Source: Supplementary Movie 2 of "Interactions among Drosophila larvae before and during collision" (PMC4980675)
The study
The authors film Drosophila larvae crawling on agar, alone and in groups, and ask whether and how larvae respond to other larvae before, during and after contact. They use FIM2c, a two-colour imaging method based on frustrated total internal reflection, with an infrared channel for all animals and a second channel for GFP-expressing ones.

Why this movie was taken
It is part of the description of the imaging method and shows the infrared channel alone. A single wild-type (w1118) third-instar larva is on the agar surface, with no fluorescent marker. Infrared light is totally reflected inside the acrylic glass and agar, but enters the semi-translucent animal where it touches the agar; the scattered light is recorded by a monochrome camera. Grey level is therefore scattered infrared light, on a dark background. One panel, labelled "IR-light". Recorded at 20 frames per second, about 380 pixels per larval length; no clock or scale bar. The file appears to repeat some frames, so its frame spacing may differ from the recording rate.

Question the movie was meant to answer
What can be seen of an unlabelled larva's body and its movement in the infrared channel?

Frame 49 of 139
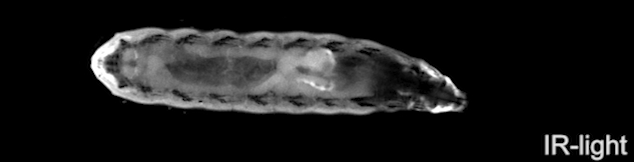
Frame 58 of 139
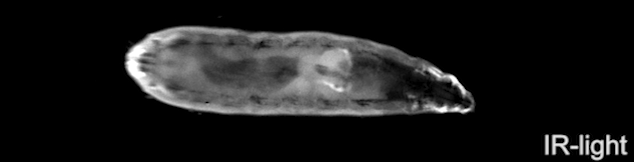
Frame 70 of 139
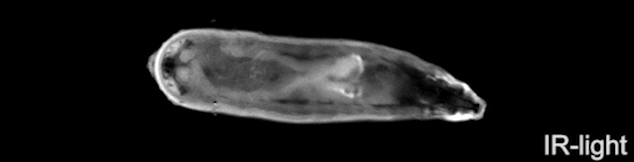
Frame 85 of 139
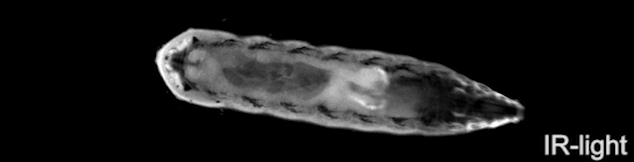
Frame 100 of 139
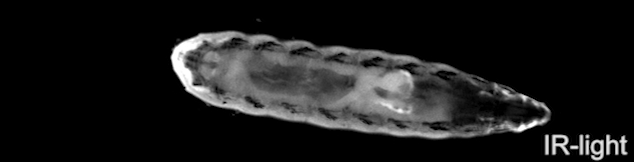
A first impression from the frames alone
Flank gaps fade ahead of visible segment shortening. In the second and third strides (frames 52-60 and 103-111) the dark patches fade from the tail forward and the scalloped outline smooths in segments that have not obviously shortened. They return behind the wave, sharpest in the extended body. Muscle contraction in the same segment should not close a gap before it shortens, so displaced haemolymph or viscera may inflate the segment from within. The patches could then be a label-free indicator of internal filling or pressure that precedes the muscle wave.

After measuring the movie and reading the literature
Larval flank creases fade together before the wave
In two filmed fly larvae, a row of dark creases along each flank faded almost at once over the middle of the body as the tail began to contract, so most front segments lost their creases before the contraction wave arrived, while becoming slightly wider.

What is untested comes first: no muscle, pressure or body depth was measured, so the cause of the fading is inferred.

Between contraction waves, a crawling Drosophila larva seen from below shows one pair of dark, branched creases per segment. The first reader noticed that they fade before segments shorten, and proposed that displaced fluid or viscera fill each segment ahead of the muscle wave.

The fading is real in 3 of 3 strides of this larva, and is neither motion blur nor a product of the duplicated frames. The timing is only partly as described. In front segments, half the darkness is gone about 5 unique frames (0.26 s) before half-shortening, in 15 of 15 overlapping windows. In tail segments the lead is about one frame, and shortening usually begins first. The reason is that the fade barely travels. In 10 of 10 stride-sides, from five strides of two larvae, it sweeps more slowly in frames per distance than nothing at all would need: its slope is near zero, mostly within 1.7 frames per 100 px, while the wave needs 5.7-10.2. Fading precedes the wave in 56 of 66 bin-sides.

The second animal, in the UV channel, shows the same nearly horizontal fade in 2 of 2 strides. A window-based measure there disagreed, with a lead in only 7 of 10 front windows and a travelling slope; I judged it contaminated by wave texture.

Part of the first reader's idea survives. At half-fade, infrared front segments are 1.6-3.2% wider at unchanged length, in 6 of 6 window-strides; UV windows gave 2.0-2.5% in mid-body but only 0.3% further forward. So slight expansion ahead of the wave is seen in this larva. It is body-wide rather than segment by segment, and may reflect pressure or muscle release.

Liu et al. 2023 (PMC10409504) showed with labelled tendons that lateral transverse muscles contract together in A2-A7 only between waves. Their release at tail contraction would let creases out together and permit the widening. I put this at about 50%, and passive body-wide hydrostatic unfolding, which follows body length closely (r=0.965), at about 40%. They may act together.

In the source paper Fig. 2f includes the creases, unlabelled; Fig. 5, the supplement and the passages read do not mention them. What remains new is a visible, label-free correlate of a known phase, seen in two animals and awaiting a muscle-specific test.

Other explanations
1. Body-wide hydrostatic inflation or passive unfolding as the tail shortens (about 40%; may act together with LT release). This also keeps part of the first reader's idea. FOR: in infrared front windows (180-270 px) width is already up 1.6-3.2% at half-fade while local length is 99-103%, in 6 of 6 window-strides; projected area is up 1-5%. In UV the 155-205 px windows are up 2.0 and 2.5% in 2 of 2 strides. r=0.965 with length. AGAINST: in the frontmost UV windows widening is only 0.3% at half-fade in 2 of 2 strides, though fade times there are late and unreliable; length and darkness partly decouple in Movie 3 (r 0.70-0.86, length less reliable in bends). Area gain is not volume: depth unseen.
2. Filling that advances segment by segment just ahead of the muscle wave (about 5%). AGAINST: the fade does not travel with the wave (10 of 10 stride-sides). FOR: shallow tail-first gradient in the tail half.
3. Local longitudinal contraction closes the gap. Possible in tail segments; AGAINST in front, where half-fade occurs at 99-103% of local length (infrared).
4. Change of agar contact alone (about 5%): may explain why creases look dark, does not explain timing.
5. Motion blur or repeated frames: rejected.

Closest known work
Nearest: PMC10409504 (opened in parts; Liu et al., eLife 2023). Side-view tracking of labelled tendon cells in free third-instar larvae shows LT2 contracting synchronously in A2-A7 only between waves, longitudinal muscles in sequence; the authors speculate on hydrostatic head extension. SAME: body-wide synchrony against a travelling wave, same phase. NEW here: unlabelled ventrolateral creases, seen from below, that switch with that phase; not described in the passages read.
PMC6572865 (opened by passages): says transverse muscles contract after longitudinal ones, sequentially; this conflicts with PMC10409504 and would not predict a synchronous fade.
PMC9199175 (opened by passages): travelling segment-length kinematics; no creases in passages returned.
PMC3549958 (opened by passages): original FIM paper; contraction wave and area change, visible organs; no crease timing in passages returned.
Heckscher 2012 (pistoning) is known only as cited in PMC10409504; not opened.

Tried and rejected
Per-patch contrast along tracks was contaminated by the bright tail edge and gave late rear fades; replaced by a bottom-hat index. UV material windows gave fade slopes of 3.1-3.6 frames/100 px, like shortening (2.5-3.5), against my reading; the kymographs in that call show wave stripes entering the windows, so fixed lab bins were used. That choice was made after seeing the result. An earlier statement that front segments fade without widening, or while narrowing in stride 3, came from a check with a baseline taken after widening had begun; a check with earlier baselines shows 1.6-3.2% widening, and the statement is withdrawn. Width correlations in fixed body coordinates change sign with body taper and were not used. One UV script gave no output and was rerun.

